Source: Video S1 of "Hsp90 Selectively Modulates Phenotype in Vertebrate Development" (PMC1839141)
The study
The authors partially inhibit Hsp90 in zebrafish embryos, with the drugs radicicol or 17AAG or with morpholinos, and ask whether and how this changes development in wild-type and mutant strains.

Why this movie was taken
It belongs to the part where drug doses and treatment times are tested in wild-type strains, and is one of several movies of the heart in live embryos. The embryo was drug-treated; the caption does not say which drug, strain or age. In these tests treatment usually began at 30% epiboly (about 4.6 h after fertilisation) with 10 µM radicicol or 3.3 µM 17AAG, was left overnight at 28 °C and washed out. Hearts were generally examined at 48–72 h after fertilisation, in partially anaesthetised embryos under an inverted microscope. Single panel, greyscale transmitted light, no fluorescent marker described. No clock or scale bar; frame interval and scale are not stated.

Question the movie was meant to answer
What do the heart and the region around it look like in a live embryo after Hsp90 inhibitor treatment?

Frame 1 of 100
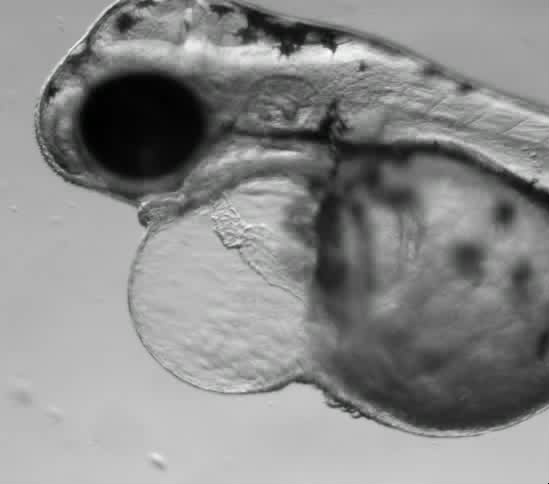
This is the heart of a live, drug-treated zebrafish embryo, seen from the side, and its pericardial cavity is grossly swollen with fluid. Normally the heart is a compact, looped pump tucked between jaw and yolk: the atrium takes venous blood arriving over the yolk, and the ventricle drives it forward to the pharyngeal arch arteries. Hsp90 helps fold and stabilise many signalling proteins and, with Unc45b, muscle myosin, so partial inhibition early on could disturb heart patterning, looping or contraction.

Here the pericardial wall bulges below the head as a clear, taut sac. The heart appears drawn out, with a narrow, crumpled segment beneath the pharynx, probably ventricle and outflow, continuing into a thin-walled part, probably atrium, that slants toward the yolk. Weak pumping may have let fluid accumulate, but leaky vessels or failed osmoregulation could do the same, and the fluid itself may be stretching the heart. One frame cannot show whether it beats or moves blood.

Much else has formed: a pigmented eye, an ear, branched melanophores and chevron-shaped trunk muscle, suggesting roughly the third day or later. Embryos this young can survive poor circulation because oxygen diffuses through the skin.

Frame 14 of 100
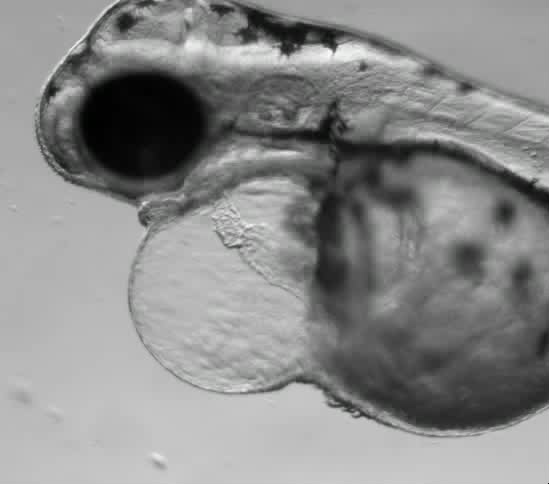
The heart is beating, so early Hsp90 inhibition has not abolished excitable, contractile muscle here. The atrium-like chamber nearer the yolk goes through about five beats between frames 1 and 14: it is narrow or drawn out at 1, 6, 11 and 14 and rounded, with its upper wall bulging, at 2, 5, 10 and 13. One beat therefore lasts about two and a half frames, but without a frame interval this gives no heart rate.

The rounded form is probably the filled chamber and the narrow one the emptied chamber. Coarse grains appear inside the chamber while it is rounded and largely go when it is narrow. They are probably blood cells carried in with the filling, although folds of the wall could add to the texture.

The narrow segment beneath the pharynx, probably the ventricle, stays crumpled and rocks slightly with each beat. It may contract weakly, or fill poorly across the tight constriction between the chambers. No stream of blood cells is seen crossing, so beating need not mean effective pumping. The pericardial sac stays equally swollen, as expected if the fluid accumulated long before these few beats.

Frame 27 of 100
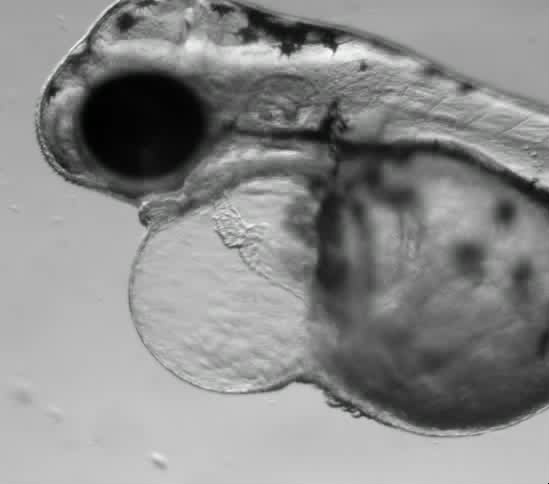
The atrium-like chamber keeps a steady rhythm, which points to working pacemaker cells; in normal zebrafish these form a ring where the venous inflow meets the atrium (PMC3473062). It beats about five more times between frames 14 and 27, rounded at 15, 18, 20, 23 and 26 and narrow at 14, 19, 24 and 27. Forms a few frames apart belong to different beats, so they cannot be joined into one slow contraction.

When the same point of the beat is compared across cycles, the chamber walls return to the same place but the grains inside do not: at 5 and 18 the rounded outline matches while the grain pattern differs. Wall cells should return to the same positions each beat, so the grains are most likely blood cells tumbling freely in the lumen. The atrium then does take in blood cells, and the narrow, clearer form is the emptied one.

The ventricle-like segment keeps the same crumpled texture and only rocks at the narrow junction. No blood cells visibly cross into it, and the pericardial swelling is unchanged.

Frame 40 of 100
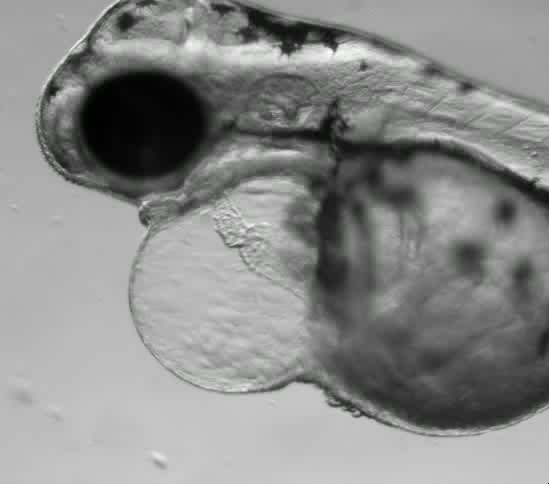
The two chambers move in step, one ventricular movement for each atrial beat, so they are coupled mechanically at least. The atrium-like chamber beats about five times between frames 27 and 40, rounded at 28, 31, 36 and 39 and narrow at 27, 32, 35 and 40. Across its middle it is roughly a quarter narrower when emptied than when full.

The ventricle-like segment changes far less, its length varying by less than a tenth. It is slightly longer, with its end drawn toward the atrium, when the atrium is emptying or narrow (32, 40), and slightly shorter when the atrium is round (31, 36). That opposite timing is what normal alternation would give: the ventricle receives a little fluid as the atrium empties and shortens weakly as the atrium refills. A shrinking atrium pulling on a limp ventricle through the junction would look the same, and outlines alone cannot separate them.

The segment never rounds out as a filled ventricle would. No blood cells visibly cross the junction, and the pericardial swelling is unchanged.

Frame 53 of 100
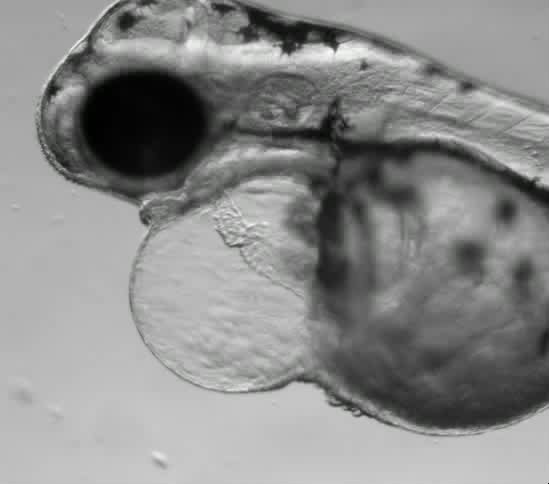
The atrium-like chamber fills and empties about five more times by frame 53, and the grains inside it suggest what each contraction does with the blood. At 44, 49 and 52 the chamber is round and grains are spread through it. At 45, with the atrium shrinking, they lie in a smaller patch close to the junction; at 48 and 53 the chamber is narrow and most have gone from view. The emptying atrium therefore probably drives its cells toward the ventricle. In wild-type embryos contraction starts at the venous inflow, passes along the atrium and then reaches the ventricle (PMC3473062), which would push blood this way. Sparse sampling leaves the direction open: if the heart beat faster than about once in two frames, the order would be reversed.

I cannot follow the cells beyond the junction. The ventricle-like segment keeps the same crumpled pattern at the same point of each beat, with no shifting grains like those in the atrium. Perhaps few cells enter, so blood may slip back into the veins; folds in the ventricular wall could also hide a few. The pericardial swelling does not change with the beat.

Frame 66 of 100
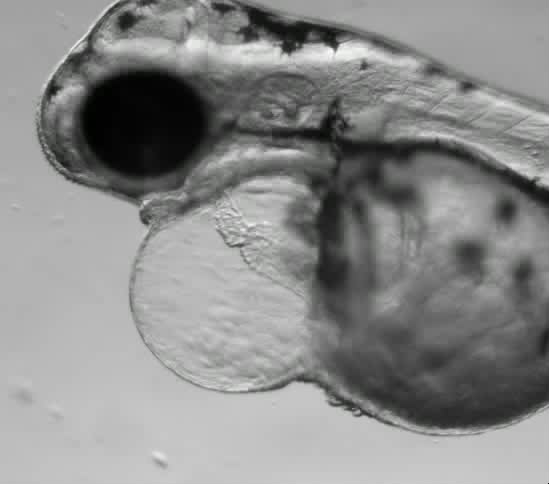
The atrium-like chamber keeps beating rapidly and regularly, so its pacemaking and calcium cycling hold. From its narrow form at frame 53 it is round at 54, 57, 60, 62 and 65, narrow at 61 and 66, and long and smooth at 56 and 64, about five beats in all. The steps 60 to 61 and 61 to 62 show the swing best: a rounded chamber full of grains, then a narrow, nearly clear one, then a round, grainy one again.

Such a beat could still deliver little blood. Movement is confined to the heart: I see no stream of cells over the yolk or along the trunk, although vessels out of focus could be missed. Blood cells may therefore mostly shuttle in and out of the atrium rather than circulate.

The ventricle-like segment again stays crumpled, slightly longer when the atrium is narrow and slightly shorter when it is round. Weak ventricular muscle or too little inflow could explain its small size. The pericardial swelling persists.

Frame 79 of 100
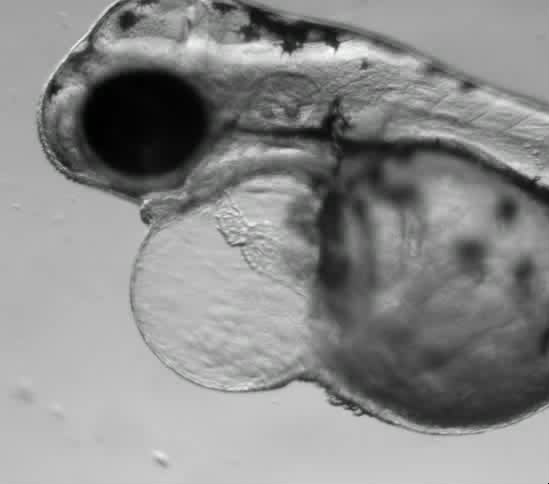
The atrium-like chamber beats about five more times, so the rhythm holds through the interval. It is narrow at frame 66, round at 67, 70, 75 and 78, long and smooth at 69, 72 and 77, and narrow again at 74 and 79. Taken as stages of one beat, the order is probably narrow, long and smooth, rounded and grainy, shrinking with grains near the junction (71, 76), then narrow again. The coarse grain accompanies the full chamber, not a contracted wall.

The smooth stage suggests that the atrium lengthens and takes in clear fluid before many cells come into view, or that its first filling is out of focus. By 78 the grains fill the rounded chamber.

The ventricle-like segment stays small and crumpled and follows the atrium beat for beat with a slight change in length. Excitation could be reaching it, but passive pulling through the junction would also keep it in step. No blood cells visibly cross, and the pericardial sac stays swollen, so a regular atrial beat still does not demonstrate useful output.

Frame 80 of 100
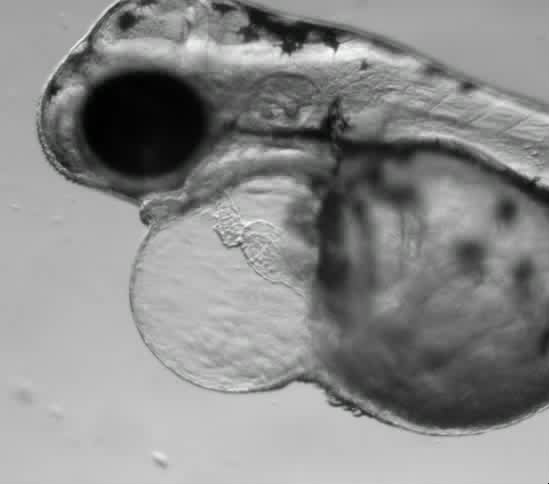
The atrium-like chamber refills within a single frame step, changing from a narrow, faint-edged form to a rounded, sharply outlined one that bulges most on its upper side near the junction. Each step covers about two fifths of a beat, so a change this large is expected. Grains also spread through the chamber, as if blood cells arrive with the filling.

The ventricle-like segment changes too. It is slightly shorter and more bunched, and its end at the junction has moved away from the atrium. If this is active shortening, the ventricle is contracting weakly while the atrium refills, the normal alternation of the two chambers. Some blood could also be pushed back through a leaky junction, but I see no blood cells crossing it. Equally, the ventricle may simply recoil once the atrium stops pulling on it. The pericardial swelling is unchanged.

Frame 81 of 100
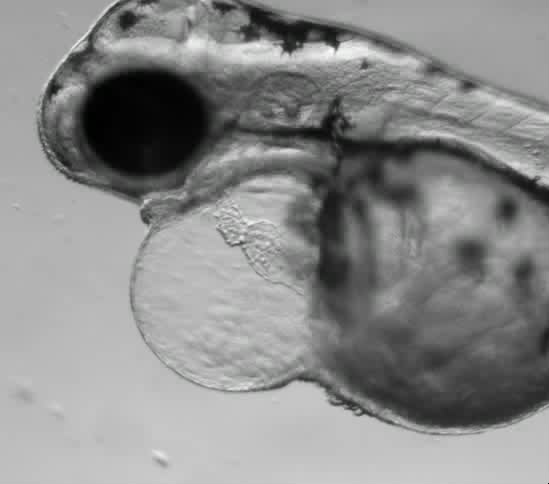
The atrium-like chamber is still full but is probably just starting to empty. It stays rounded and densely grained, so blood cells still fill it, while its upper wall begins to sink and the whole chamber sits slightly closer to the yolk. This step covers about two fifths of a beat, so the rounded, filled state lasts for a good part of each cycle.

The ventricle-like segment swings back toward the atrium and becomes slightly longer, without rounding out. A bulging atrium pressing on it would push it the other way. The shift fits a contracting atrium that draws the junction toward itself, or a ventricle that relaxes and takes in a little fluid. The junction stays narrow, no blood cells visibly cross it, and the pericardial swelling is unchanged.

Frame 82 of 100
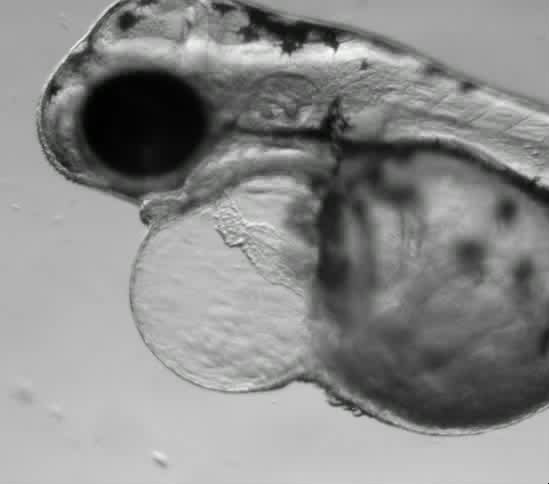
The atrium-like chamber has emptied and is probably beginning to relax and refill. The rounded, grainy form has become longer and smoother, and its upper wall now slopes toward the yolk instead of curving steeply. Most grains have gone from view, so blood cells have left the chamber between these two frames. Cardiac muscle cells that stop shortening would lengthen as venous fluid returns, which could stretch the wall into this smooth form.

The contraction itself falls between the two frames, so I cannot see which way the cells went. In a normal heart the valve region would pass them forward into the ventricle; here some could have slipped back toward the veins.

The ventricle-like segment stays small and crumpled, with its end still near the atrium. It does not clearly expand or show grains arriving, so forward flow is possible but not shown. The pericardial swelling is unchanged.

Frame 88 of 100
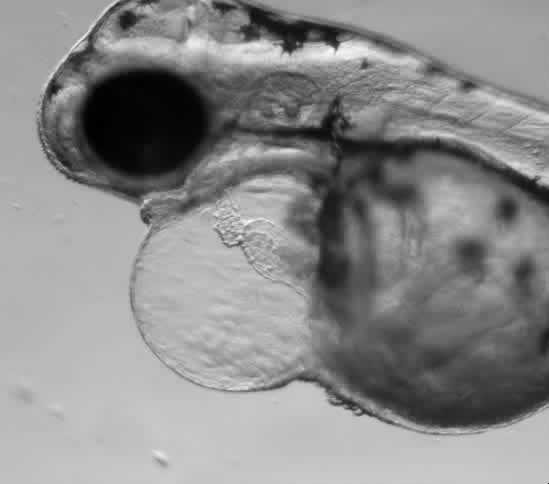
The atrium-like chamber beats repeatedly in this short interval. Long and smooth at frame 82, it is rounded at 83, shrinking and grained at 84, long and smooth at 85, rounded and grained at 86, narrow at 87 and rounded once more at 88. Rounding returns every two to three frames, which fits the steady beat of about two and a half frames, so the pacemaker is firing regularly. Beating faster than once in two frames cannot be excluded from sampling this sparse.

The grains come and go with the filling, dense in the rounded chamber at 86 and 88 and sparse in the narrow one at 87. The atrium thus exchanges blood cells at each beat.

The ventricle-like segment is slightly more bunched at 88, when the atrium is round, than at 87, when the atrium is narrow, the same pairing as at frame 80. That suits weak ventricular shortening while the atrium refills, but passive tugging through the junction remains possible. The segment never clearly fills, no blood cells visibly cross, and the pericardial swelling persists: a rapid rhythm without demonstrated output.

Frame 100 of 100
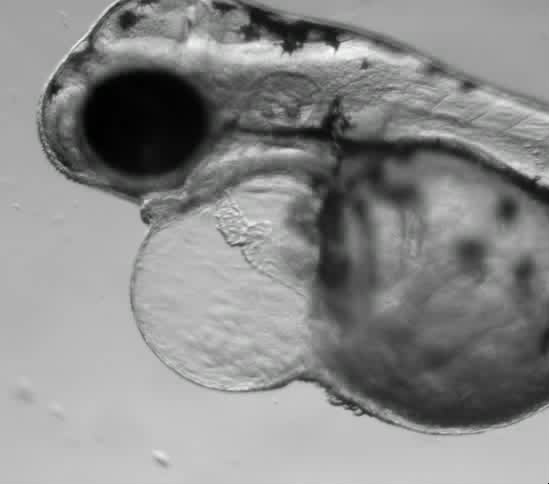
The atrium-like chamber beats to the end of the movie at the same rhythm, so its pacemaker and muscle keep working under this gross swelling. It is rounded at frames 88, 91, 93, 96 and 99, long and smooth at 90, 95 and 98, and narrow at 92 and 100. Its grains, probably blood cells, fill it at 91, 94, 96 and 99 and are few at 95 and 100.

At frame 100 the ventricle-like segment is slightly longer and less bunched than at 88, while the atrium has lost its rounded bulge. This pairing fits an emptied atrium with perhaps a little fluid entering the ventricle; tugging at the junction could also do it.

No blood cells visibly cross the junction and the pericardial sac is unchanged. Overall, this heart is rhythmic but stretched: its atrium takes in and loses cells at every beat, next to a small, poorly filling ventricle. Without a matched untreated embryo, the movie cannot say whether Hsp90 loss acted on heart muscle, patterning or fluid balance.

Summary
A zebrafish heart pumps by alternation: pacemaker cells at the venous end excite the atrium, the atrium fills the ventricle, and the ventricle ejects toward the pharyngeal arches. In this drug-treated embryo the rhythm persists but ventricular filling looks poor. From frame 1 the pericardial cavity is hugely swollen, and the heart is drawn out between pharynx and yolk. The atrium-like chamber beats steadily throughout, about once in 2.6 frames (five beats in 13 frames). It is narrow when emptied (1, 14, 61, 87, 100), long and smooth as it relaxes (9, 82), and rounded when full (5, 44, 86). While it is full, grains fill its lumen; their pattern differs at every beat although the walls return to the same place, so they are probably blood cells. They draw toward the junction before the chamber narrows (45, 71). The ventricle-like segment moves once per atrial beat, slightly longer when the atrium is narrow and shorter when it is round, but by less than a tenth of its length. The swelling does not visibly change, so it predates the recording.

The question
The movie answers the descriptive question clearly for the region around the heart. Fluid distends the pericardium into a taut sac in every frame, while eye, ear and trunk muscle have formed. The study's normal-looping embryo (Video S2) shows no such sac, and a radicicol-treated embryo with an unlooped heart (Video S5) has a much smaller pericardial space, though their ages may differ. For the heart, it shows a stretched, narrow organ with a regularly beating atrium-like chamber (compare 60, 61 and 62) and a crumpled, poorly filling ventricle-like segment. Chamber identities are inferred from position. Heart rate cannot be given without a frame interval, and if the heart beat faster than once in two frames the order of forms would be reversed. Forward flow and output are not shown. With one embryo and no matched control, the movie cannot show that Hsp90 inhibition caused these features, or whether the heart defect or the fluid came first.

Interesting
1. The chambers behave differently: the atrium-like one narrows by roughly a quarter at each beat, while the ventricle-like one hardly changes length. The difference is fairly certain; its cause is not. Weak ventricular muscle, too little inflow, or passive tugging by the atrium could explain it. Calcium imaging with high-speed video would show whether the ventricle is excited, and myosin staining whether its sarcomeres are intact.

2. Blood cells probably enter and leave the atrium at every beat, yet none are seen in the ventricle, over the yolk or along the trunk. In Video S5, movement like a blood stream does show over the yolk. Cells here may shuttle between atrium and veins instead of circulating; vessels out of focus and the crumpled ventricular wall could also hide flow, so confidence is moderate for the atrium and low for the rest. A gata1 reporter line filmed at high speed would follow the cells.

3. The two chambers lie almost end to end, rather than side by side as in a looped heart. Looping may have failed, or the oedema may have pulled a looped heart straight. The arrangement is moderately certain from one side view. Imaging a myl7 reporter before swelling begins, or draining the pericardium, would test the order.

